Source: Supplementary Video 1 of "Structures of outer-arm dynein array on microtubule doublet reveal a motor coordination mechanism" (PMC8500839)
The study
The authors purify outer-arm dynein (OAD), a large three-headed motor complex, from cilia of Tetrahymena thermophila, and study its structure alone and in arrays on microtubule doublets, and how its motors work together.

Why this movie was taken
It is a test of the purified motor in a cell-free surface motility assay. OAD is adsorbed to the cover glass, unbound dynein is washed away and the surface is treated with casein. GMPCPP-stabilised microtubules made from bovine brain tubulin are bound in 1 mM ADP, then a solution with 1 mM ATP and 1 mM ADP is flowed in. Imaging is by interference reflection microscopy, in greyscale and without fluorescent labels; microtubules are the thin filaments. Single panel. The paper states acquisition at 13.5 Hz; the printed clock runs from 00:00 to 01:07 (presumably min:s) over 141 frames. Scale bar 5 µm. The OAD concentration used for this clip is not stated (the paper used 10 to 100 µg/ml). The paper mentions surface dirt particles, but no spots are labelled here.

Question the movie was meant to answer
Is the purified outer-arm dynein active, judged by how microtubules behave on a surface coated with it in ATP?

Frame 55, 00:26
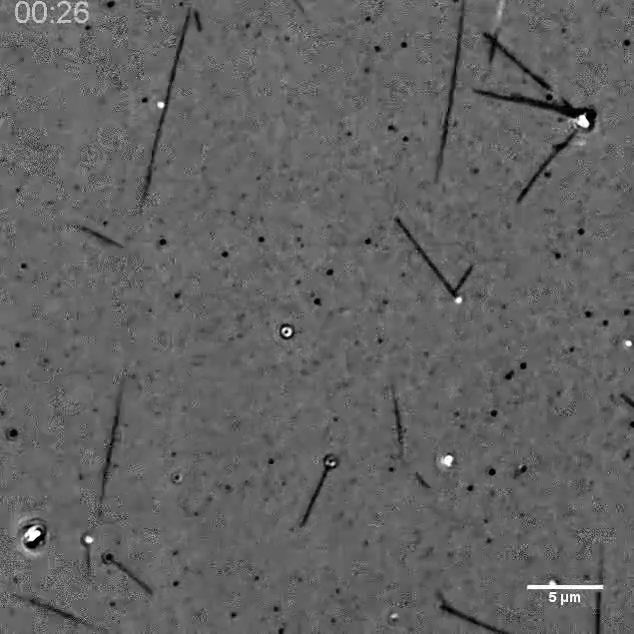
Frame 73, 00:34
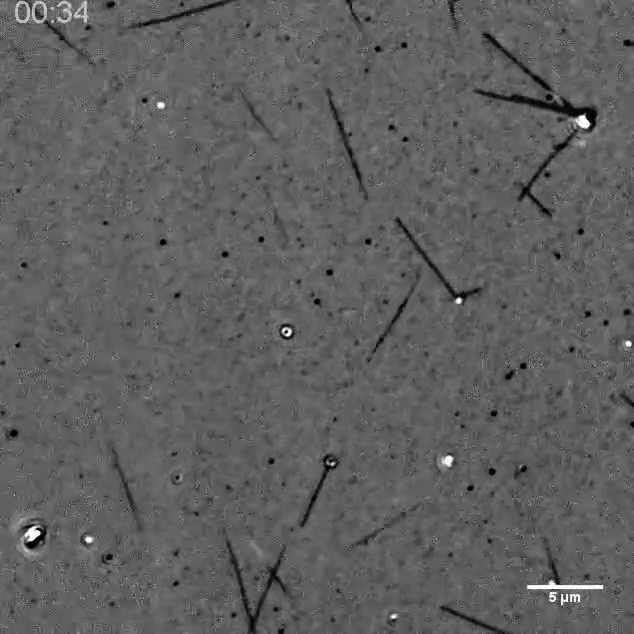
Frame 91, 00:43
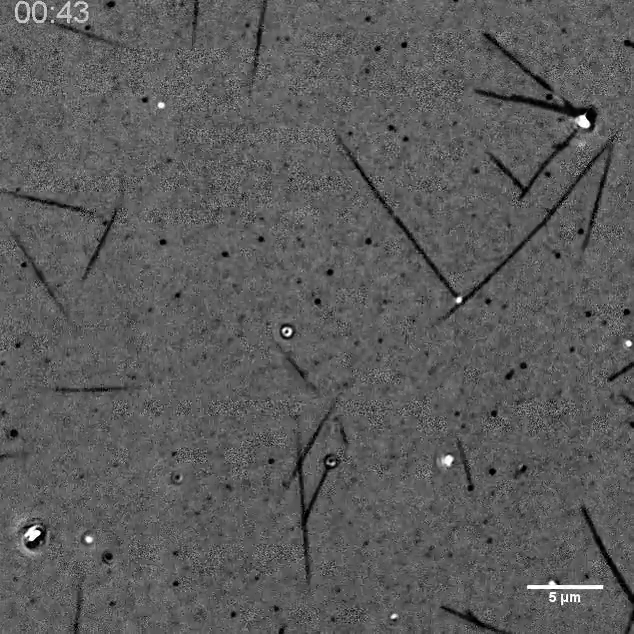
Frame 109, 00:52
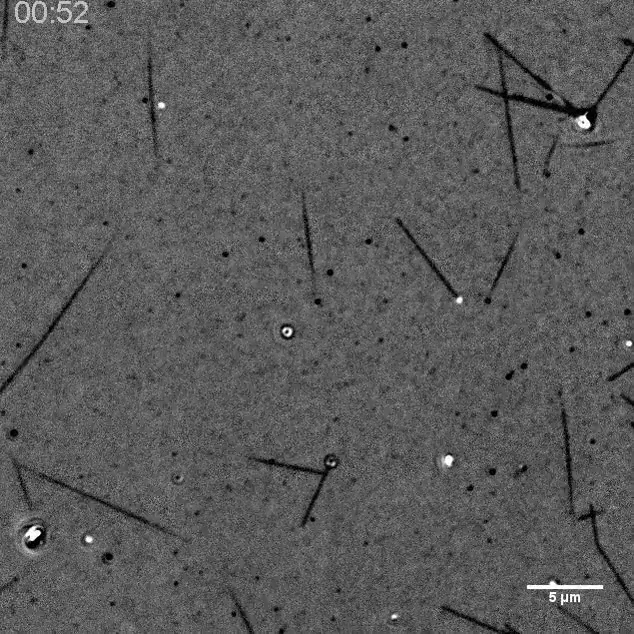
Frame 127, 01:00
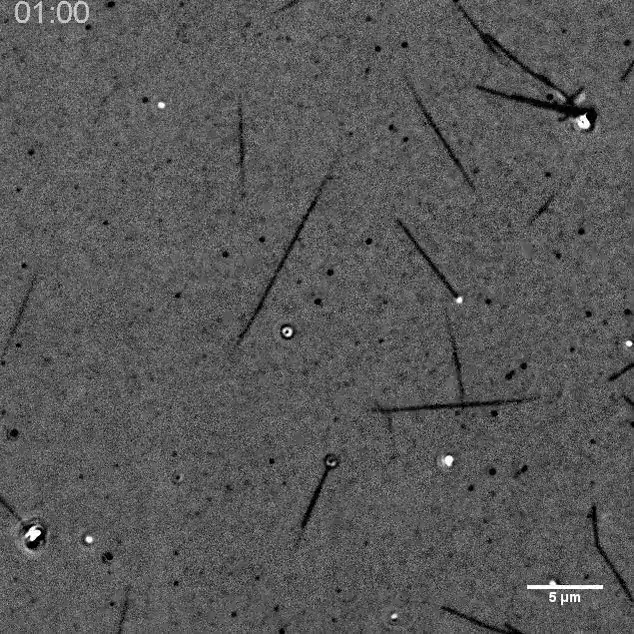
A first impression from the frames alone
Gliding microtubules run collinear along captive microtubules instead of only crossing them. Seen: at frame 89 a second microtubule of about 7 µm lies almost exactly on the captive, and at frame 91 it continues the same straight line beyond the captive's free end. That is opposite to the direction in which the captive glided in, so if both were driven by the same minus-end-directed motor the pair is antiparallel. At frame 97 the lower captive at the aggregate looks thickened, with a faded gliding end projecting along its axis. Possible further cases, less certain, are the dark-ringed captive at frames 1 and 127, where a longer filament shares its line, and close parallel passes at frames 21 and 65. Established: crowded microtubules on surface-bound axonemal dynein can align after collisions. Inference: a captive may steer a glider by steric alignment, or dyneins may bridge the two filaments as they do between doublets. Chance overlap remains possible because traffic is dense.

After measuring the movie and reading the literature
Gliding filaments overlap stuck ones; steering mostly unsupported
On glass coated with ciliary dynein, gliding microtubules sometimes run along stuck ones, but two of the three runs whose approach I could measure were already within about 6 degrees of the line, and six of seven measured arrivals at about 18-29 degrees crossed straight over.

What could not be tested comes first. A steering claim needs four things: turns on contact compared with free turning (done), collinear exits compared with chance (done, weak), a blind count of every contact by entry angle (not done; I measured a subset), and polarity marks with labelled dynein (impossible in this movie). No other listed movie shows this assay.

The overlaps are real. At frames 86-93 a glider about 7 µm long runs along the captive at the bright particle and leaves beyond its free end. The captive had glided in the opposite direction, so the pair is antiparallel by inference. At 95-98 a glider bends onto the lower captive at the aggregate. At 125-128 one joins the ringed captive and stays.

Two of these three runs were within about 6 degrees of the captive's line before contact. The headline glider, extrapolated straight, would still have crossed its captive at a shallow angle. Its turn, about 3.5 degrees, is ordinary: 47% of 70 free three-frame windows turn as much.

The third run is the exception. It arrived at about 27-29 degrees and left at about 8-9. Only 1 of 70 free windows turned 15 degrees or more, though windows overlap and my tracker omits strongly bent filaments. It is also 1 of 7: the other six measured arrivals at about 18-29 degrees crossed straight over.

Several results go against a purely geometric reading. Collinear exits numbered 9 against 3.8 expected at random sites for the same four captives, but with one threshold and some false events. Exits at 5-9 and 40-41 have no traced approach. A short filament swings into line at 96-98, and others bend on contact at 28-32 and 112-115. The exit at 9-11 may be a released filament.

My reading is that shared headings in dense traffic give most overlaps, with occasional contact alignment, at about 60%. The cause of any turn is untested. Dynein bridging is possible, since outer-arm dynein bundles brain microtubules and lets them slide with ATP (PMC9232216), but nothing here requires it, and the one run measured kept its speed overall.

The source paper plots velocity only, in Fig. 1c and Extended Data Fig. 1a-b, and excludes collision errors from tracking. What is left as new is one measured turn onto a stuck filament. The original 13.5 Hz recording, with every contact scored by entry angle, would settle whether that is a rule.

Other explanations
(1) Pure chance overlap and wander, including case 2. For: fits case 1 fully; headings are uneven (56 to 190 segments per 20-deg bin), which raises chance collinearity. Against: case 2's bend on contact, the bent filaments in checks and the weak exit excess. About 25%. (2) Dynein bridging, sliding one filament along the other. For: outer-arm dynein cross-bridges brain microtubules in vitro (PMC9232216). Against, all indirect: no lasting speed change in the one run measured, unbound dynein washed away, 6 of 7 oblique arrivals crossed. Motors are unlabelled, so it is untested. About 8%. (3) Release of filaments held on the same particle or captive, not steering: for C2 9-11 (out-of-focus streak beside C2 at 5-8, none seen arriving) and possibly C3 40-41 and C2 1-2. About 60% for those events only. (4) Inherent leftward turning of Tetrahymena outer-arm dynein: reported as 3.4 deg per 60 s at 10 µM ATP, too slow for case 2. Cases 1 and 2 do both turn left on screen, but only 17 of 35 free tracks did (mean 1.05 +/- 1.12 deg). Under 3%. (5) Image artefact: compression varies between frames, but overlaps persist over frames. Under 3%.

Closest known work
Nearest opened: PMC9232216 (passages): Chlamydomonas outer-arm dynein bundles brain microtubules, parallel or antiparallel, and with ATP filaments slide out of bundles. Same: filament moving along filament with outer-arm dynein present. Differs: pre-formed bundles with motors seen by EM; here stuck single filaments on a dynein surface, motors unseen. What is left as new: one measured turn onto a stuck filament. PMC9537190 (passages): Tetrahymena outer-arm dynein gliding arcs left; density kept too low for collisions. PMC9894751 (passages): a passive actin nematic steers kinesin-driven microtubules; a dense matrix, not single filaments. PMC5489493 (not opened; abstract opening only): gliding actin orders through enhanced acute-angle collisions. Alignment of microtubules after collisions on surface axonemal dynein (Sumino and colleagues, 2012) is a lead from memory, not found or read.

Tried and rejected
First captive kymographs used wrong coordinates and were redone. A misplaced captive fit of 55.5 deg was replaced by 52.5 deg. Steering in the headline case was dropped after comparison with free tracks. Intrinsic left turning was tested and dropped. Of the parallel passes offered, at 21 the long filament crosses C1's free end at 18-19 deg, and at 65 a short one passes beside C1 at a visible offset. An earlier wording, that nearly all runs were already on course, was wider than my count and is now 2 of 3. Absolute speed was not used: clock-based median 6.2 µm/s, about twice the paper's mean of about 3, and linking favours fast filaments.

